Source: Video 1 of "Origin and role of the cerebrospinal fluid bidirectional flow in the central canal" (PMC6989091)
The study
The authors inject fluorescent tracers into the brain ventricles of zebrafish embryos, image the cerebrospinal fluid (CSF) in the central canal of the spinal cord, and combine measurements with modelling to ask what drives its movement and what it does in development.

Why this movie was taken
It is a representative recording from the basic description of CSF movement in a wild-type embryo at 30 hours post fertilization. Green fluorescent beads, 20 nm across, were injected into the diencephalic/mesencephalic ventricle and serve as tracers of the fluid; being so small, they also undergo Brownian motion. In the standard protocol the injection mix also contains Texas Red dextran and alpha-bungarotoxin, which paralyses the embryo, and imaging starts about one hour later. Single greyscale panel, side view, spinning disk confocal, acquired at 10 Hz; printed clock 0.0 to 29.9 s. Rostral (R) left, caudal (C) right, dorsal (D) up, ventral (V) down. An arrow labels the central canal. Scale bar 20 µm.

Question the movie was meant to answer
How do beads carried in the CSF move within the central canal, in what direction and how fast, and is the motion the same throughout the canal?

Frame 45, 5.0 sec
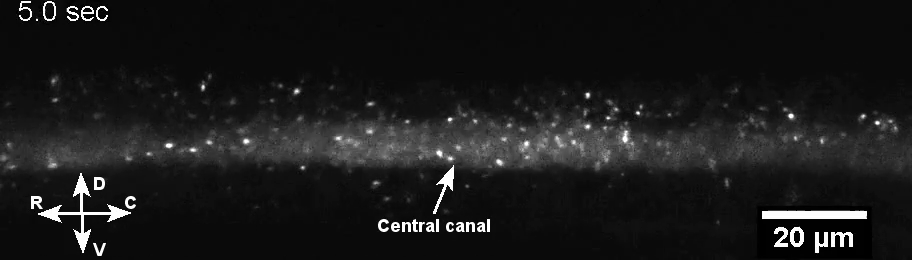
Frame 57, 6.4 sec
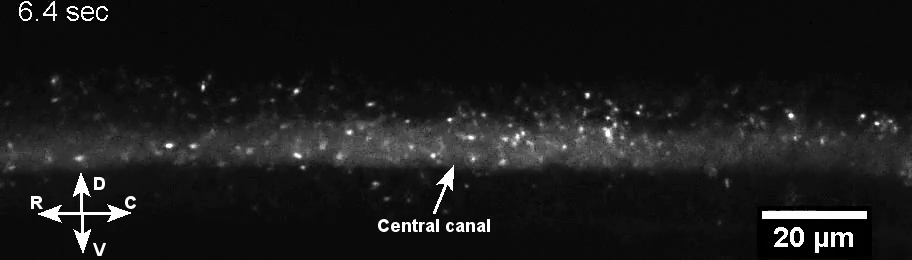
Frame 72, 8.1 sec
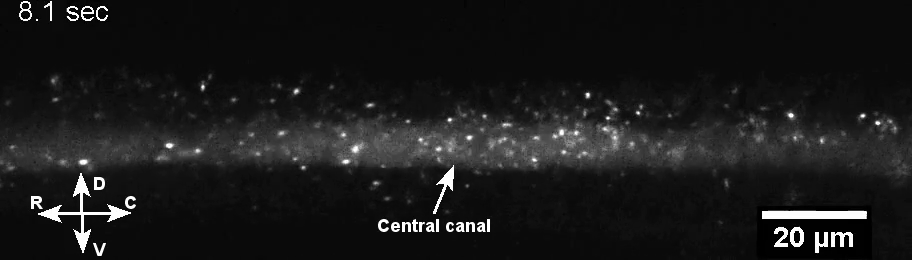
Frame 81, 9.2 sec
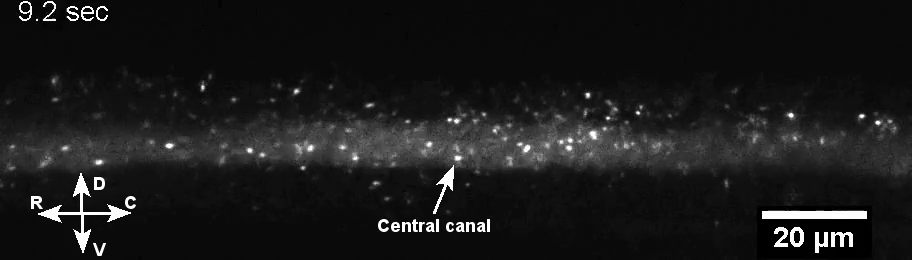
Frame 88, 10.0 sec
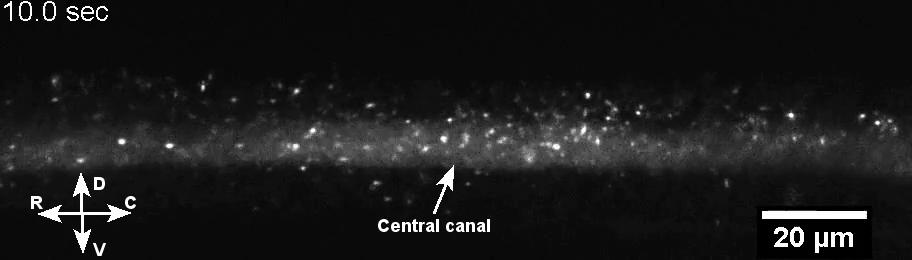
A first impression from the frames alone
A reversed wall current recurs at one fixed place under the ventral stream. Seen: wall-hugging beads run rostrally, against the usual ventral direction, in the same short stretch at about 5.0-6.4, 16.9-17.8 and 27.6-28.1 s. Beads also rise just rostral of it. The second run repeats the path and speed of the first. At about 17.8-19.8 s two neighbours part there: one lifts and ends rostral, and the other turns caudal once it has lifted off the wall. Inference: a small standing eddy fixed to the wall, turning opposite to the main loop. It could come from backflow under cilia tips, a gap between ciliated cells, a cilium with the wrong tilt, or a cell protruding into the lumen. A model in which the ventral region pushes uniformly would not predict it. Alternative: three chance paths of Brownian beads, or motion across the canal seen in projection.

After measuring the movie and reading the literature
A spot where spinal canal flow turns backwards
At one fixed spot in each of two zebrafish embryo recordings, fluid on the floor of the spinal canal runs toward the head instead of the tail, with fluid rising on one side and sinking on the other, as if a small eddy there turned the opposite way to the usual flow.

The first reader saw beads run toward the head along the canal floor in one short stretch, against the usual ventral flow. All three named runs are there frame by frame, and in the second the bead lifts and turns caudally. Of 17 tracked wall runs in the stretch, 8 go rostral by more than 1 µm and 2 caudal; in the other bins the count is 10 rostral to 28 caudal.

Some measurements pull the other way. The averaged floor flow is -2.2 µm/s with an interval reaching -0.1, and its middle third is only -0.4. Tracks alone give -0.92 with an interval across zero, and one coarse window was positive in the middle third. Three other floor positions of 65 show weaker reversals. So the reversal is recurrent at one place, but not unique or constant.

The firmest signals lie around it. Beads rise at 4.5 µm/s on the rostral side and sink at 1.8 on the caudal side, in every third of the movie. The structure therefore reaches mid-canal and is not a thin wall eddy. Net rotation there is opposite to the main loop at 1 of 27 positions, narrowly missing correction for the number tested (p=0.054). The roof is insecure: image correlation shows caudal flow, tracks do not.

One other movie could be tested, Video 5, where the canal is closed by ablation. It has one similar site: floor -1.9 µm/s in all thirds, a riser and a sinker. The site was found by scanning 40 positions. Its rotation is not detected in the standard box, and its caudal roof fades once a stuck bead is avoided. Video 6 lacks direction labels, and no mutant was measured.

What is seen, then, is a local floor reversal with a riser and a sinker, once in each of two movies. A closed cell turning the opposite way is the likely reading. Its cause is untested, because cilia are unlabelled and there is one optical plane. A dorsal cilium pushing caudally and a ventral cilium with the wrong tilt are about equally likely; a passive gap is less so, since the plotted model gap shows no visible reversed floor.

The source paper already reports vortices in this movie, models them, and says that dorsal cilia can create recirculation. Its profiles, including the ablation profile in Figure 4D2, average along the canal and would hide a local cell. What remains is the place, persistence, floor reversal and probable rotation sense. Beads imaged with labelled cilia, in volume, would settle the driver.

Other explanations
1. Ventral cilium with wrong tilt or beat plane pushing rostrally: fits a floor faster than the roof; needs labelled cilia. About 30%.
2. Passive gap in ventral cilia, eddy turned by neighbours: fits its place between ordinary loops. Against: floor speed of about 2 µm/s is large beside the driven flow, and the plotted model gap shows no visible reversed floor. About 15%.
3. Three-dimensional or sideways loop, or a protruding cell, seen in one section: fits the insecure roof; not excludable. About 15%.
4. Backflow under cilia tips: expected shallow and widespread; the riser and sinker lie 20-30 px above the floor. About 5%.
5. Chance Brownian paths or bead artefact: against are all-thirds riser, sinker and the Video 5 floor; for it are the marginal Video 1 floor interval and p=0.054. About 5%.

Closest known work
PMC6989091 (source, opened): nearest. Same movie; reports vortices in it, and proposes gaps, unequal beat frequencies and dorsal cilia as causes. What is left as new: the place, its persistence over 30 s, the rostral floor with riser and sinker, the probable opposite rotation, and a similar site in Video 5.
PMC10617989 (opened at keywords): at 3 dpf motile cilia on both walls; says only ventral cilia are motile in the embryo, unlike the source's dorsal 298 of 1704; no bead eddies in the passages returned.
PMC6143598 (abstract only): bidirectional canal flow.
PMC7200650, PMC5799192 (abstracts only): ciliary vortices on coral and swirls in airway mucus; other systems.

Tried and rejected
Drift, splices, duplicates: rejected (1, 9). Blinking spot under the wall near x 485: below the wall and not travelling (14, 24). 'Shallow wall eddy': rejected, riser and sinker reach mid-canal (24, 42). 'Unique place': rejected, weaker reversals at 3 other positions (16). 'Caudal roof shown in both movies' (my first draft): withdrawn after tracks and the stuck-bead control (41, 42). Video 5 position x=300 also flagged for floor and rotation (-0.6 µm/s; -0.04 rad/s), too weak to count after correction (32, 41). Video 6 as control: 27 of 37 floor positions flagged leftward, orientation unknown (32). Video 7 wall finder failed (31). Literature search for near-wall ciliary backflow gave nothing directly relevant (37).

